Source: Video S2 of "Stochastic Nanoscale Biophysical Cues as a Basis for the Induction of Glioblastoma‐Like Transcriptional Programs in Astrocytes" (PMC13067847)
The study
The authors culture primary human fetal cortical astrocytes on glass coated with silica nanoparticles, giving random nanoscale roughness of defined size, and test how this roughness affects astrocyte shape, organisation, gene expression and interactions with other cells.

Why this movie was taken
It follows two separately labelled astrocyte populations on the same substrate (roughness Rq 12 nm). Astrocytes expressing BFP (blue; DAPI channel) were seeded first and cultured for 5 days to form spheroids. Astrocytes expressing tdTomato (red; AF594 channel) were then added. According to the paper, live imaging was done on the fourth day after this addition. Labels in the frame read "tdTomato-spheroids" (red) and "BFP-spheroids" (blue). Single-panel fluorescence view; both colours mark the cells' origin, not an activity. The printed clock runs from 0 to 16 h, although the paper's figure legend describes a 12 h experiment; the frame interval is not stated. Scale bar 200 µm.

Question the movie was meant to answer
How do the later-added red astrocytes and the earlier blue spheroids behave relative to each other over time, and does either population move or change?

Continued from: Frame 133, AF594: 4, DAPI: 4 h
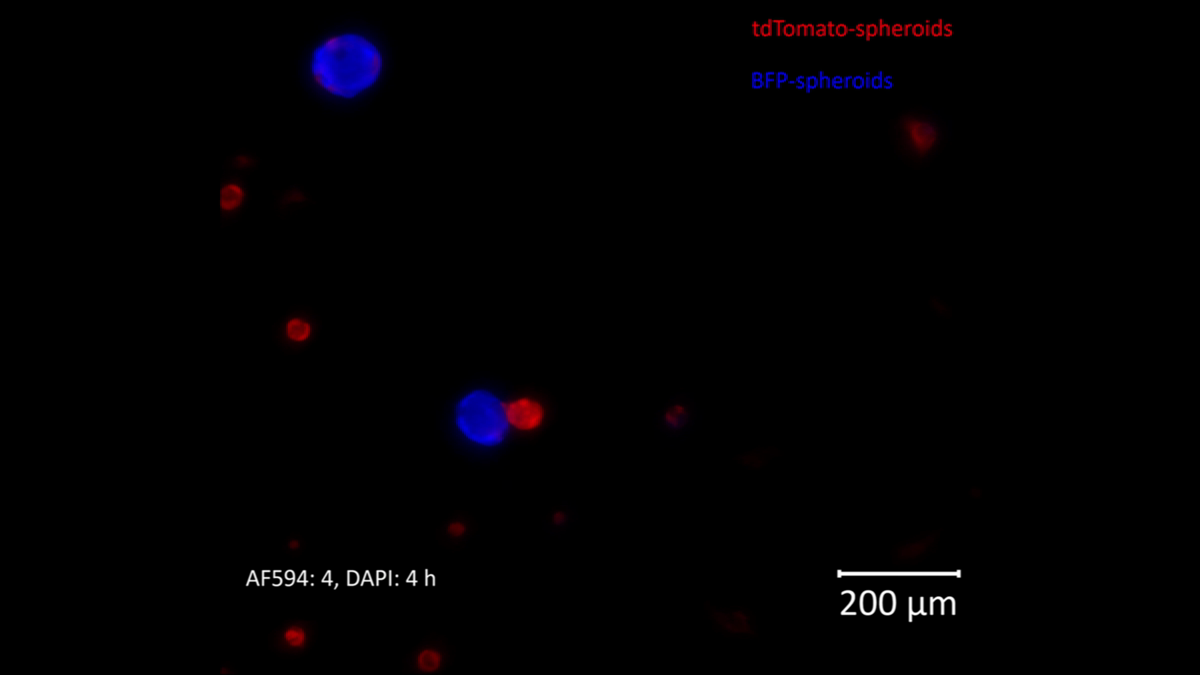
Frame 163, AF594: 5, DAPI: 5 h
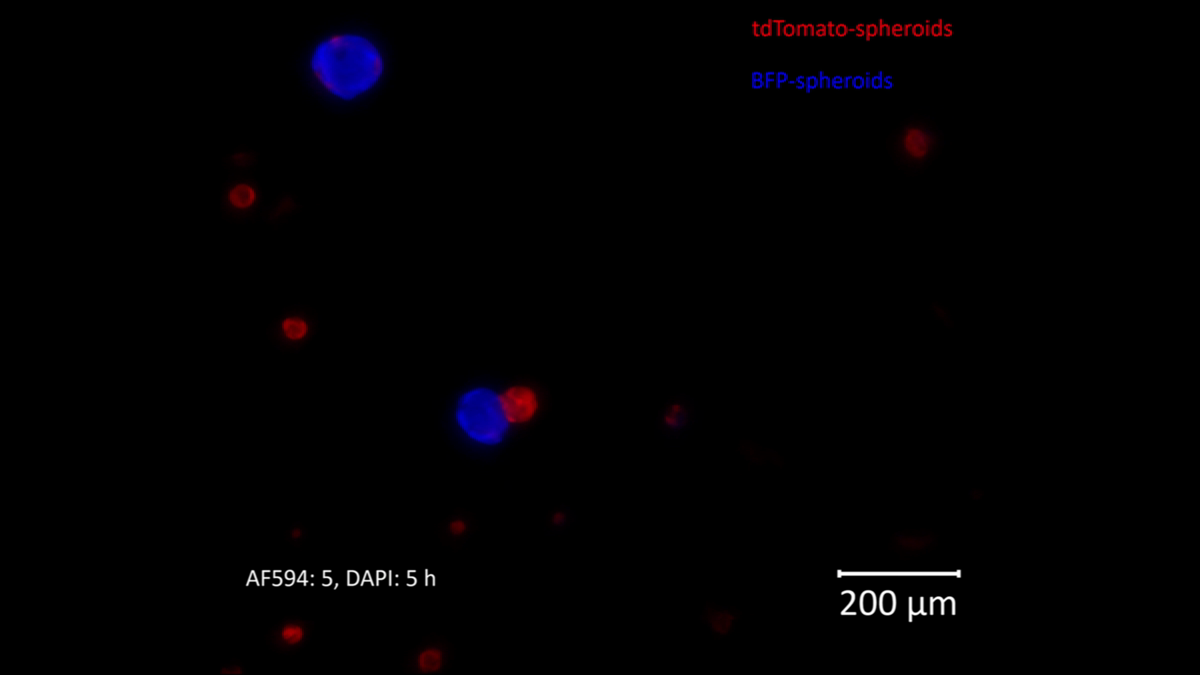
The tdTomato cluster strengthens its hold on the lower BFP spheroid. Its tapered junction thickens first, while the spheroid keeps rotating in its earlier direction, by roughly 10° over the interval. Then, late, the cluster swings the opposite way, back by about 12° toward the taper's attachment, travelling 15-20 µm. The taper shortens into a broader contact, and the centres draw about 7 µm closer with little net travel of the spheroid. The opposite turns of the two bodies are what a shortening link between them would produce: the spheroid's attachment site and the cluster are drawn toward each other. This fits junctional cells recruiting more cadherin contacts while actomyosin tension reels the pair together, although a change in viewing geometry could exaggerate the widening. The cluster and the spheroid's tdTomato patch move apart, so nothing suggests that the cluster seeks that patch. The labels still occupy separate domains, so adhesion is advancing without visible intermixing.

Free tdTomato bodies remain changeable: the upper-right one rounds up as it moves about 15 µm, while the dim body below the larger BFP spheroid stretches again, so its earlier shortening was temporary. The bright body near the lower edge, previously fast, nearly pauses. Both BFP spheroids stay compact.

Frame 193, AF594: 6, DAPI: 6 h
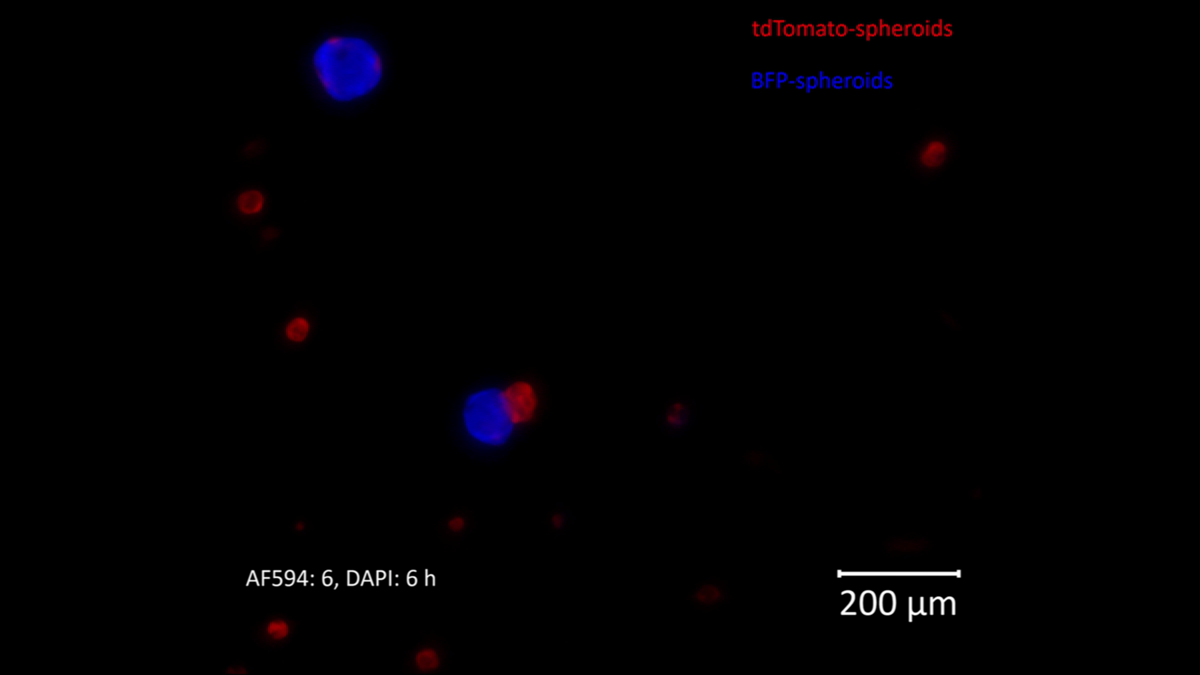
The lower BFP spheroid and tdTomato cluster move from tethered docking to a broader, flatter junction, the first step expected of fusion. Early in the interval the cluster pivots slightly around the rim and its remaining taper disappears. It then stays seated, with its facing side flattened and its body drawn out along the junction. Their centres come about 6 µm closer, this time partly because the spheroid shifts toward the cluster by more than the small drift of the larger spheroid. Probably, expanding cadherin contacts lower tension at the interface while cortical actomyosin pulls at its edges. The notches on either side persist and the labels remain separate apart from slight overlap at the border, which projection could cause, so cells have not visibly intermixed.

Nearby free astrocytes do not join. The dim spindle below the larger BFP spheroid rounds up as it travels about 50 µm, the bright body near the lower edge resumes moving, and the upper-right one makes a late move. Both BFP spheroids remain compact.

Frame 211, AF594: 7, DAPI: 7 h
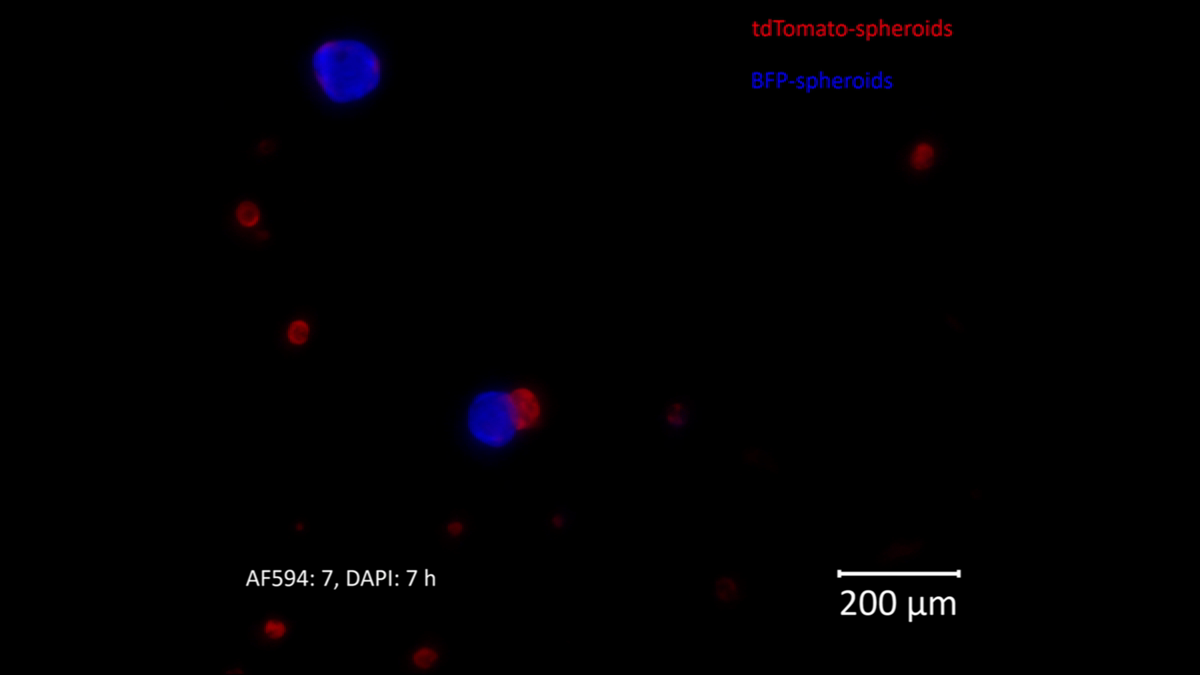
The junction between the tdTomato cluster and the lower BFP spheroid deepens as the cluster begins to cup the spheroid. The two turn together by roughly 7-10°, as the spheroid's tdTomato patch shows, and the spheroid edges about 8 µm toward the cluster's side, bringing their centres a few micrometres closer. Turning in step means that the broadened junction now holds the aggregates together mechanically. The previously flattened interface curves around a rounder spheroid. Probably the smaller or less tense aggregate yields as cadherin contacts spread and cortical tension falls across the interface. The zone carrying both labels also widens slightly, but one aggregate lying partly over the other would look the same. The notches persist and neither label reaches deep into the other domain, so this is continued adhesion rather than cell mixing.

A second pair is closing in below the larger BFP spheroid. A bright tdTomato body advances about 20 µm while a dim one moves toward it, shrinking their gap from roughly 30 to 10 µm; whether they will bind is unknown. Other free bodies still move independently, some by 20-30 µm, and the larger spheroid stays compact.

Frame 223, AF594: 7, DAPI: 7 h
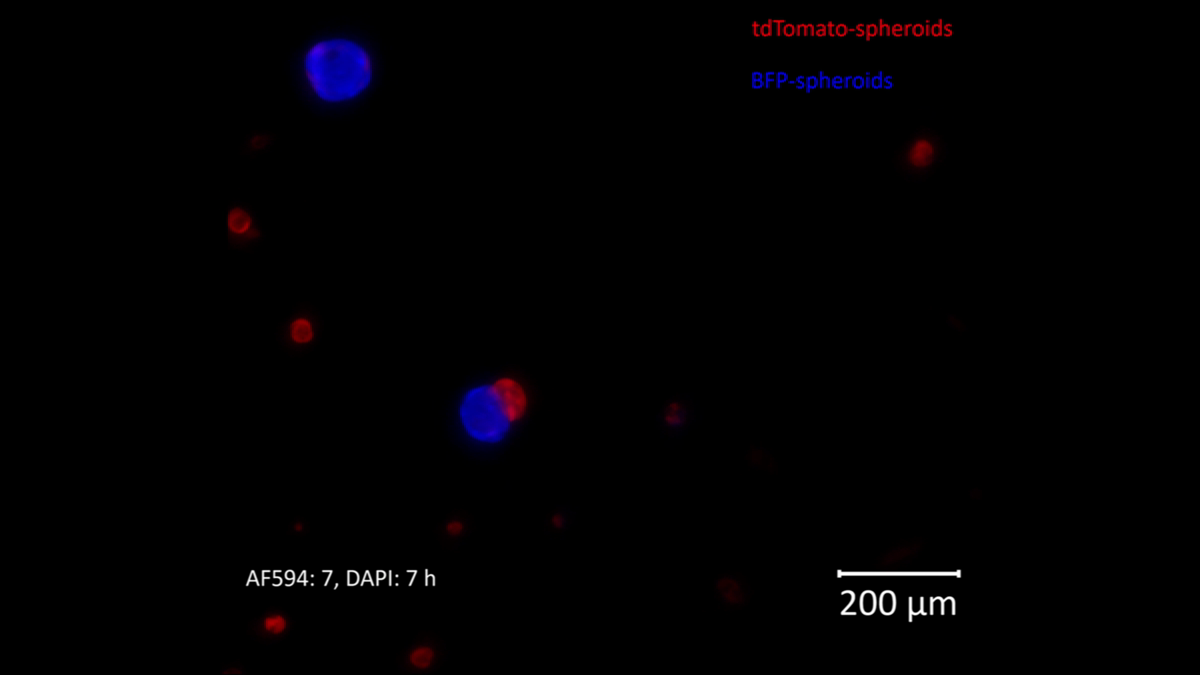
The lower BFP spheroid and tdTomato cluster now travel together as a joined unit. In one brief step early in the interval, lasting no more than about 12 minutes, the spheroid jumps about 14 µm and the cluster about 22 µm the same way, and over the interval both turn by roughly 13-15° in the same sense. Free bodies around them hardly move, so this is a real displacement of the pair. Moving and turning together without separating is strong evidence for real adhesion, probably cadherin contacts under actomyosin tension; so sudden a jump fits a substrate attachment giving way, though a local disturbance of the medium could do it. The centres draw only about 3 µm closer. The texture inside the BFP spheroid changes abruptly at the jump, so the pair probably also rolls slightly out of plane, and its sharper interface need not mean new contact. The labels still occupy distinct domains, so cells have not visibly intermixed.

The larger BFP spheroid also appears displaced late in the interval, but the edge of the stitched image beside it shifts too and nearby bodies move with it, so this is a tile misplacement, not locomotion.

The second pair now touches in projection, the dim tdTomato body forming a shoulder on the bright one; whether they have bound is uncertain.

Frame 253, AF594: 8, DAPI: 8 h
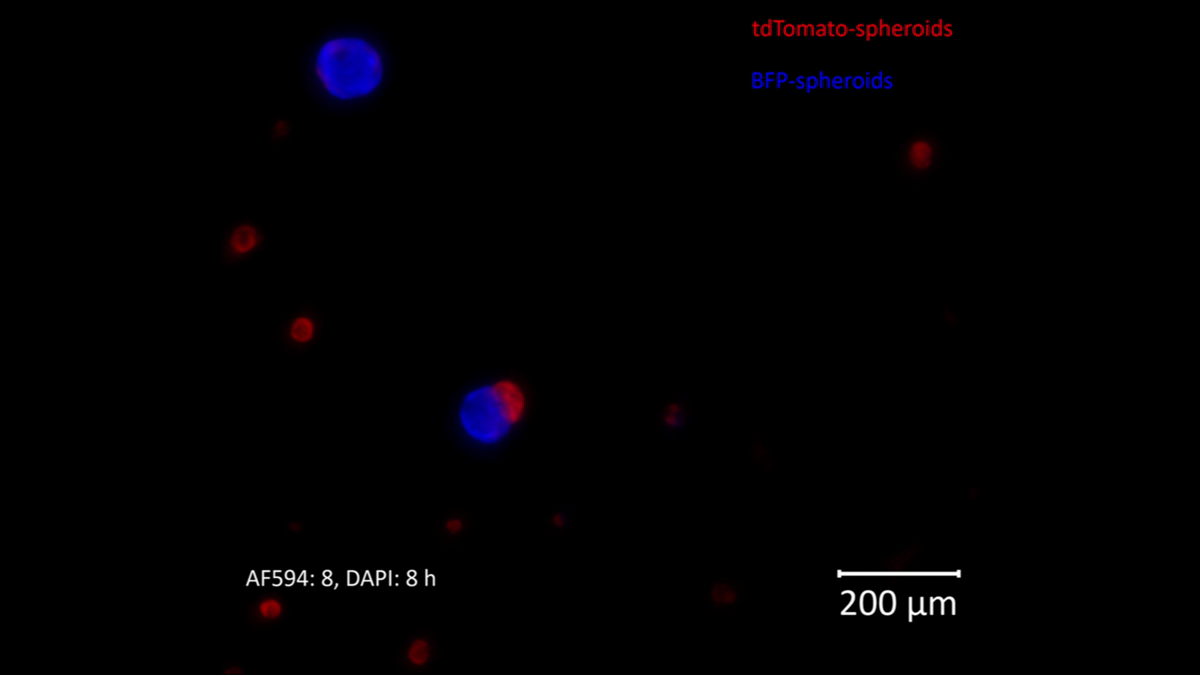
The docked BFP-tdTomato pair settles after its jump. Both aggregates shift by no more than about 4 µm, contact persists, notches remain and the labels stay in separate domains, so adhesion is stable while fusion has paused.

Free astrocytes supply most of the movement. The dim tdTomato body near the larger BFP spheroid stays stretched at first, then rounds up and advances about 25 µm toward that spheroid, stopping well short of it; releasing its rear adhesions would produce both changes at once. The bright partner of the second pair moves about 25-30 µm the other way, away from the spheroid, and its dim shoulder is lost on the original side, with faint signal now at the opposite edge; rotation, one body hidden behind the other, or separation cannot be distinguished. Neighbouring astrocytes therefore move in opposite directions within the same interval, which argues for individual motility over a shared pull.

The larger BFP spheroid and the bodies beside it appear to jump sideways together at the start, but this only undoes the image-tile misplacement of the previous interval. The spheroid itself stays in place and compact.

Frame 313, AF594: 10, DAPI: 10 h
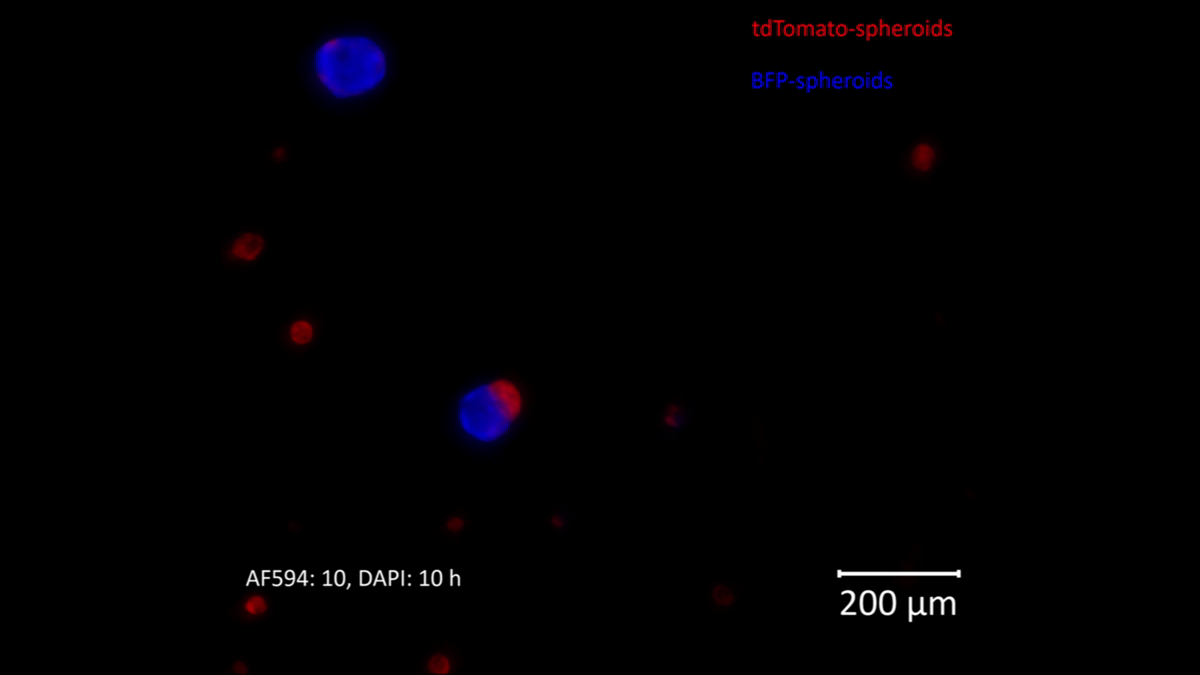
The docked BFP-tdTomato pair holds its junction for about two more hours without merging further. The aggregates shift only a few micrometres together, and their centres draw closer by no more than 2-3 µm. The notch on one side looks shallower, which could be slight junction growth or a small tilt. With no visible label exchange, adhesion is durable while cell mixing, if it happens at all, is slower; surface cells are probably held by cohesion within each aggregate.

The larger BFP spheroid widens by nearly 10 µm into a less circular outline, and its tdTomato rim patches shift slightly, one becoming clearer. The cells are probably rearranging or the spheroid is rotating a little, though focus could contribute.

Free tdTomato bodies still show no shared attraction to spheroids. The dim body near the larger spheroid moves about 45 µm away from it, and two bright bodies near the lower edge separate by a further 60 µm or so. The bright body that once had a shoulder becomes more angular, probably regaining substrate grip.

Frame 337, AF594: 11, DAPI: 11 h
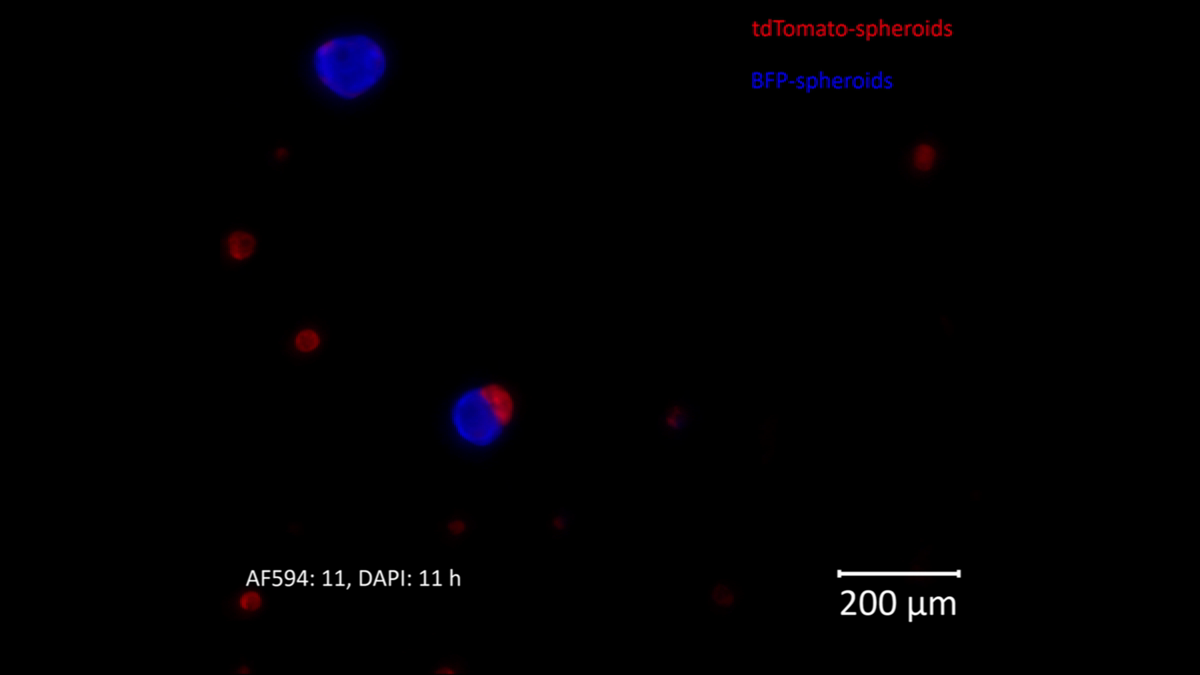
The docked BFP-tdTomato pair shifts again as a unit and takes on a smoother common outline. Early in the interval, in one brief step, the BFP spheroid and tdTomato cluster both move about 10 µm in a similar direction beyond a smaller shift shared with nearby free bodies. The pair then stays roughly in place but rotates as one, spheroid and cap turning back by about 10°, so the junction transmits force. Their centre-to-centre distance hardly changes. The cluster now sits as a cap against a straighter interface, the zone carrying both labels narrows, and the notches become shallower. The spheroid's tdTomato patch also dims and moves inward at this step, which suggests that the pair has rolled and is now seen closer to edge-on at the junction. Spreading cadherin contacts and cortical tension may be rounding the two aggregates together, but with no further approach of the centres, a new viewing angle could account for much of the change. The boundary between the labels stays sharp, so there is no visible cell mixing.

Elsewhere, the larger BFP spheroid stays in place but becomes slightly more angular. The tdTomato body below it rounds up again late, so its renewed spreading was temporary. Another free body moves about 17 µm, mostly late.

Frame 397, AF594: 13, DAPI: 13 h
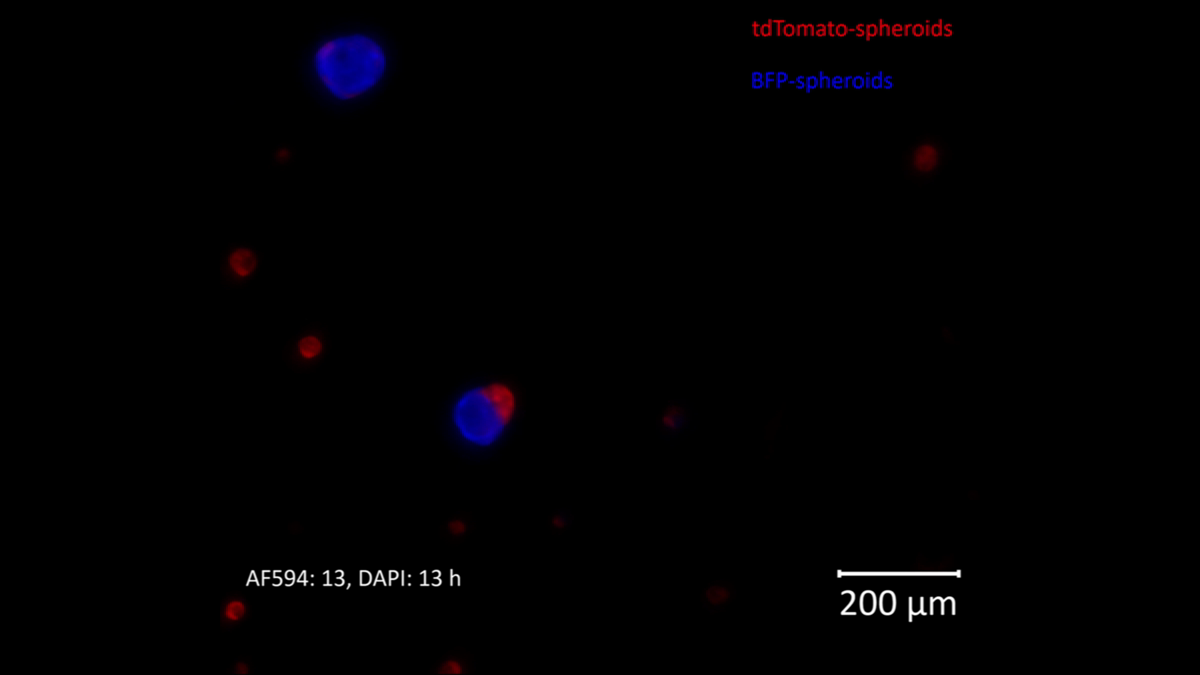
The docked BFP-tdTomato pair keeps its new, more continuous outline for about two hours but coalesces no further. Both aggregates shift by only a few micrometres, within the small drift shared across the field, and the cluster remains a cap against a nearly straight interface. Holding this shape argues against a passing tilt and suggests that junctional adhesion has settled into balance with cohesion and cortical tension within each aggregate. The labels still meet at a sharp boundary, so outline rounding has run well ahead of any cell exchange.

Motility continues in the free tdTomato bodies. The one near the lower left edge travels roughly 30 µm, most of it in the first half of the interval, while the body below the larger BFP spheroid stays nearly put before moving almost 30 µm away from it, mostly late on. Both remain round, and neither heads for a spheroid, so capture probably depends on chance encounters. The larger spheroid stays in place; one rim patch looks broader, through slight rotation or focus.

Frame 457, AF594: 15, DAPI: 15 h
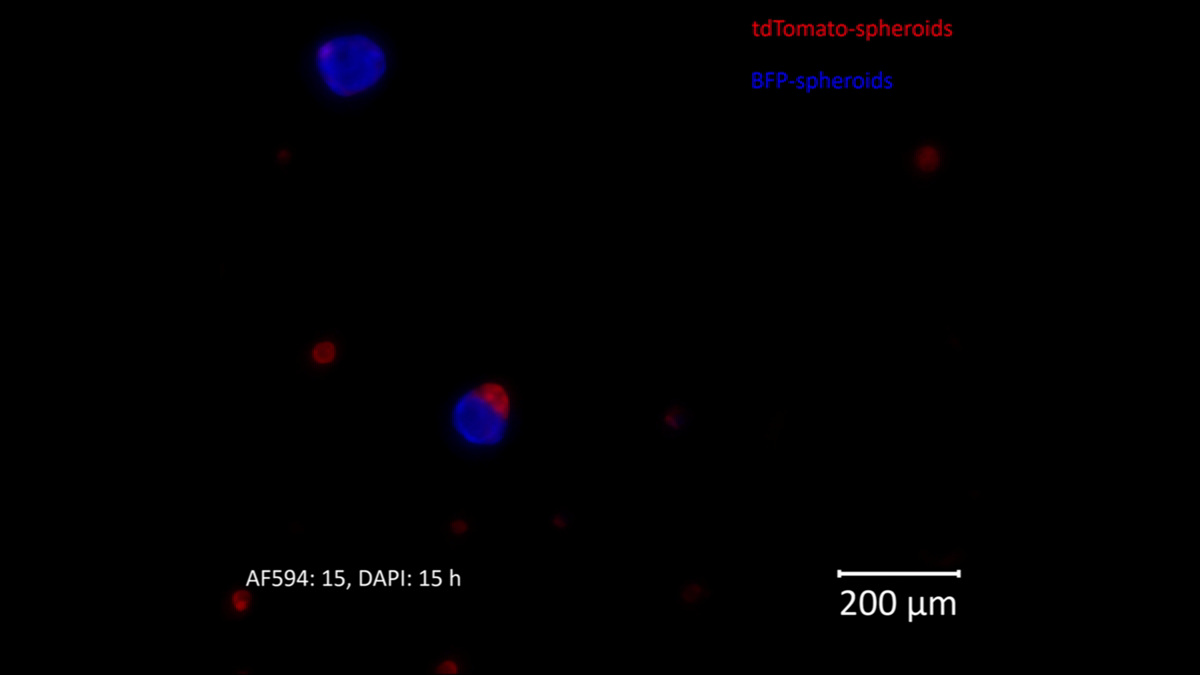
The docked BFP-tdTomato pair changes orientation without merging further. Early in the interval the tdTomato cap swings about 10 µm around the BFP spheroid, whose centre barely moves. The interface turns with it by about 15° and keeps its length, and the centre-to-centre distance stays the same. The pair then holds nearly still. The texture inside the BFP spheroid turns too, by about 9° in the same step as the cap and roughly 12° over the whole interval, so most of this movement is the pair turning as one unit, probably through uneven traction at its base, with at most a few degrees of slip along renewable cadherin contacts. Adhesion survives the movement, and the label boundary stays sharp, so visible cell mixing has still not begun.

Free tdTomato bodies again take different headings. One bright body travels about 50 µm or more and leaves the field at the left edge; its neighbour moves about 25 µm toward the docked pair, then stops nearly 200 µm short, so this is not evidence of attraction. A dim body at the lower right shifts about 40 µm. The larger BFP spheroid stays compact and in place.

